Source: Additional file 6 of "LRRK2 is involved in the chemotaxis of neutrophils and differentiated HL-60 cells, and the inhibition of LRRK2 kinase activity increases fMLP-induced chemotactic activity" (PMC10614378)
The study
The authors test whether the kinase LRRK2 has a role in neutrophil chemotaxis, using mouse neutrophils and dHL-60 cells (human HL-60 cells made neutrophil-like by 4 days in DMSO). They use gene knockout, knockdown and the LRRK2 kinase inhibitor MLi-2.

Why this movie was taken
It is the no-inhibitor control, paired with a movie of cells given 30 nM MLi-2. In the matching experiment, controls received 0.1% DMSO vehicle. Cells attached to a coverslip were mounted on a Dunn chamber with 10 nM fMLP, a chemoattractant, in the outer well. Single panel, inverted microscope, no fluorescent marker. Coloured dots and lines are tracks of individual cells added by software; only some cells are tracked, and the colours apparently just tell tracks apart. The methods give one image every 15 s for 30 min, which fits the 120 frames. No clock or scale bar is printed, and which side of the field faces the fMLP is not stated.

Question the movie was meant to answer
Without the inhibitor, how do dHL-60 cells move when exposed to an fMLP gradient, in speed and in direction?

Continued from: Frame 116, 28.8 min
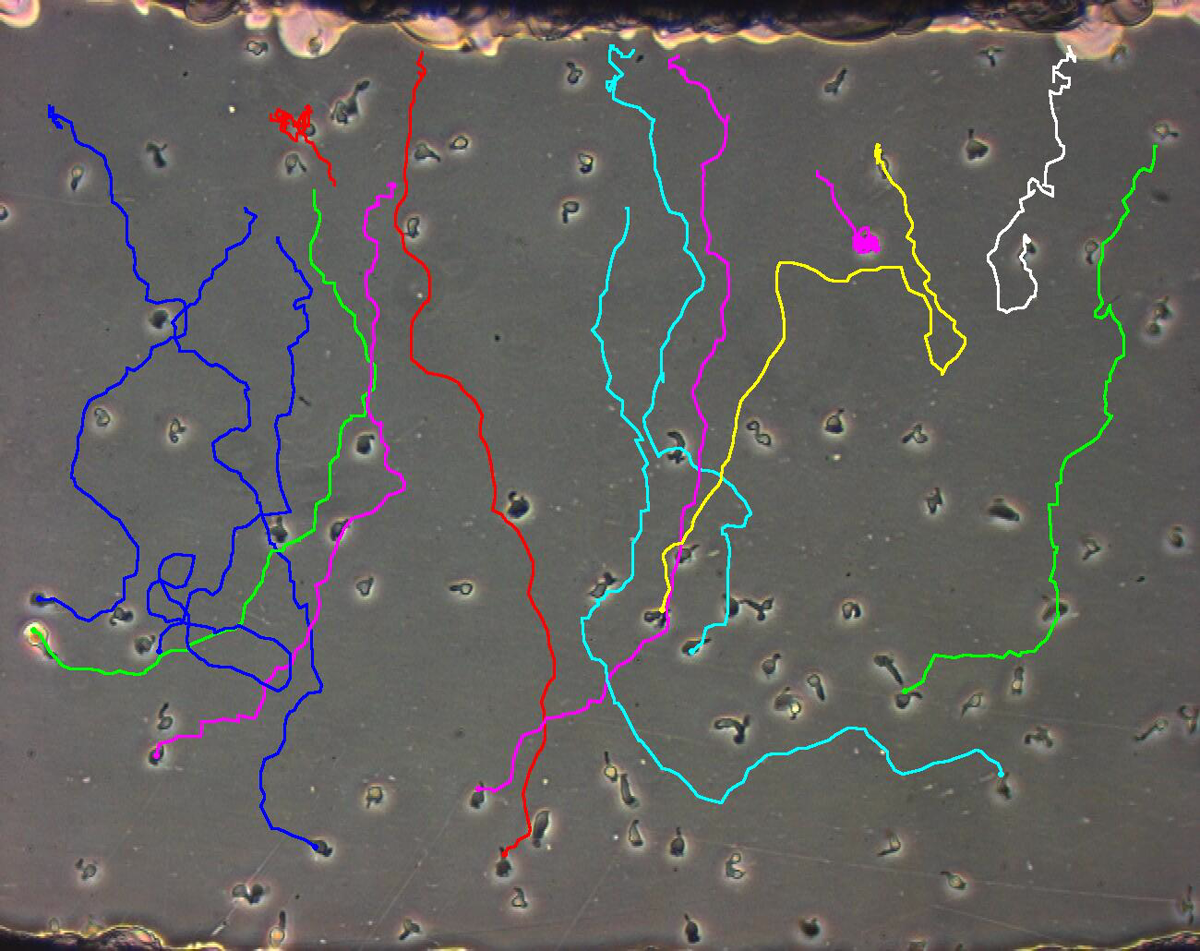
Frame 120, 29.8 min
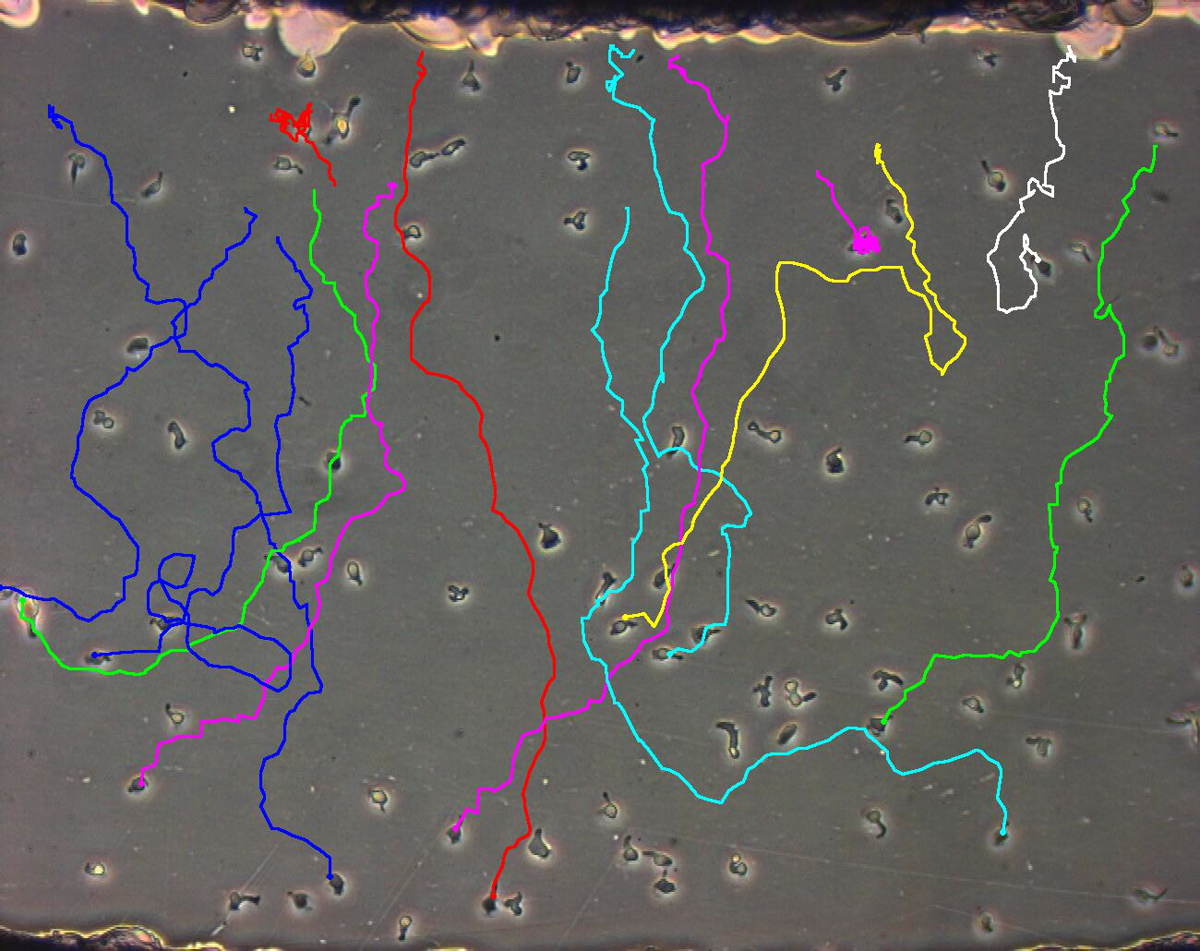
The cells are still steering as the recording ends, and the central runner now shows it best. After minutes of sideways travel it turns by about 29 min and covers about two body lengths straight toward the far rim. Its front was therefore still responsive to guidance, which weakens lasting FMLP-receptor desensitization as the reason for its detour. Five other tracked runners also step toward that rim, each by about one to one and a half body lengths.

Errors continue alongside. The formerly U-turned cell and a neighbouring runner swing sideways, the looping cell slides laterally by about two body lengths, and the large phase-bright cell moves back. Another tracked cell leaves the field sideways.

An untracked, branched cell loses one arm, bends into a hook, then straightens with its body at the end nearest the far rim, probably as one Rac-driven front wins over its rival. Uninhibited cells thus stay motile and loosely guided throughout.

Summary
Neutrophil-like cells generally sense fMLP through FPR1 and Gi. Gβγ-driven PI3K, Rac and Arp2/3 build a front, while RhoA and myosin II pull in the rear. None of these molecules is visible here. Many cells were already polarized at 0 min, with mixed orientations. By 1.5–3 min many were crawling away from the tracked rim, and by 3.8 min the longest runs were nearly straight toward the far rim. Cells roughly doubled their speed over the first 8 min, then held it. Between 6 and 16 min, cells that had jittered near the tracked rim joined in, probably because the gradient was still building or polarization was delayed. Cells repeatedly lost and regained direction: one made a U-turn by 13 min and recovered by 21.5 min. The central runner went sideways from about 20 min and turned back toward the far rim by 29 min. Most stretched cells recovered as their rears released, though one near the far rim drew back its front instead. Motility lasted to 29.8 min, although steering across the population loosened after about 23 min.

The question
The movie answers this partly. Tracked cells covered a median of about 0.8 body length per minute in the first 3 min and about one and a half from 6 min on, but no scale bar is printed, so I give no absolute speed. Direction was biased but imperfect: of about 14 tracks left at 29.8 min, roughly eleven ended well toward the far rim, two hovered near their starting rim and one gained little. Counting all cells, tracked or not, 74–86% of clear 15 s steps pointed toward the far-rim side in every part of the movie. The frames at 10.0, 17.8 and 29.8 min show this best. The fMLP side is unstated, and tracked cells began near one rim, so even random migration would spread them away from it. The same bias in untracked cells in the middle and near the far rim, with the glass itself not drifting, answers that caution and favours chemotaxis. LRRK2's contribution requires comparison with the MLi-2 movie.

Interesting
1. Some cells jittered for minutes before running, two still hovered at 29.8 min, and the whole population started slowly. Dunn chambers can take up to about an hour to form a linear gradient [PMC3001854], so a slowly forming cue is plausible; variable FPR1 responsiveness is another possibility. The paired MLi-2 movie shows a similar slow start, which points to the set-up or to cell settling. I am confident of the delay but not of its cause. Imaging a fluorescent tracer beside a receptor or PI3K-activity reporter would separate them.

2. Cell fronts sometimes outran their rears, producing long rods that later shortened (from about 4 to 20 min). In mid-field the rears let go by 17.8 min, but near the far rim one rod lost its front first, from about 11 min. Adhesion release may therefore limit some cells. I am confident of the stretching and moderately so of the mechanism. Myosin II or RhoA-pathway inhibition should prolong it, and lower adhesion should reduce it.

3. After about 23 min many advanced runners veered sideways, often in one lateral direction, while the central runner, off course since about 20 min, went the opposite way and later turned back. A tilted or flattening gradient is possible; lasting receptor desensitization fits that recovery poorly. My confidence in the cause is low. Mapping the gradient, adding a uniform-fMLP control and reversing the gradient would test it.

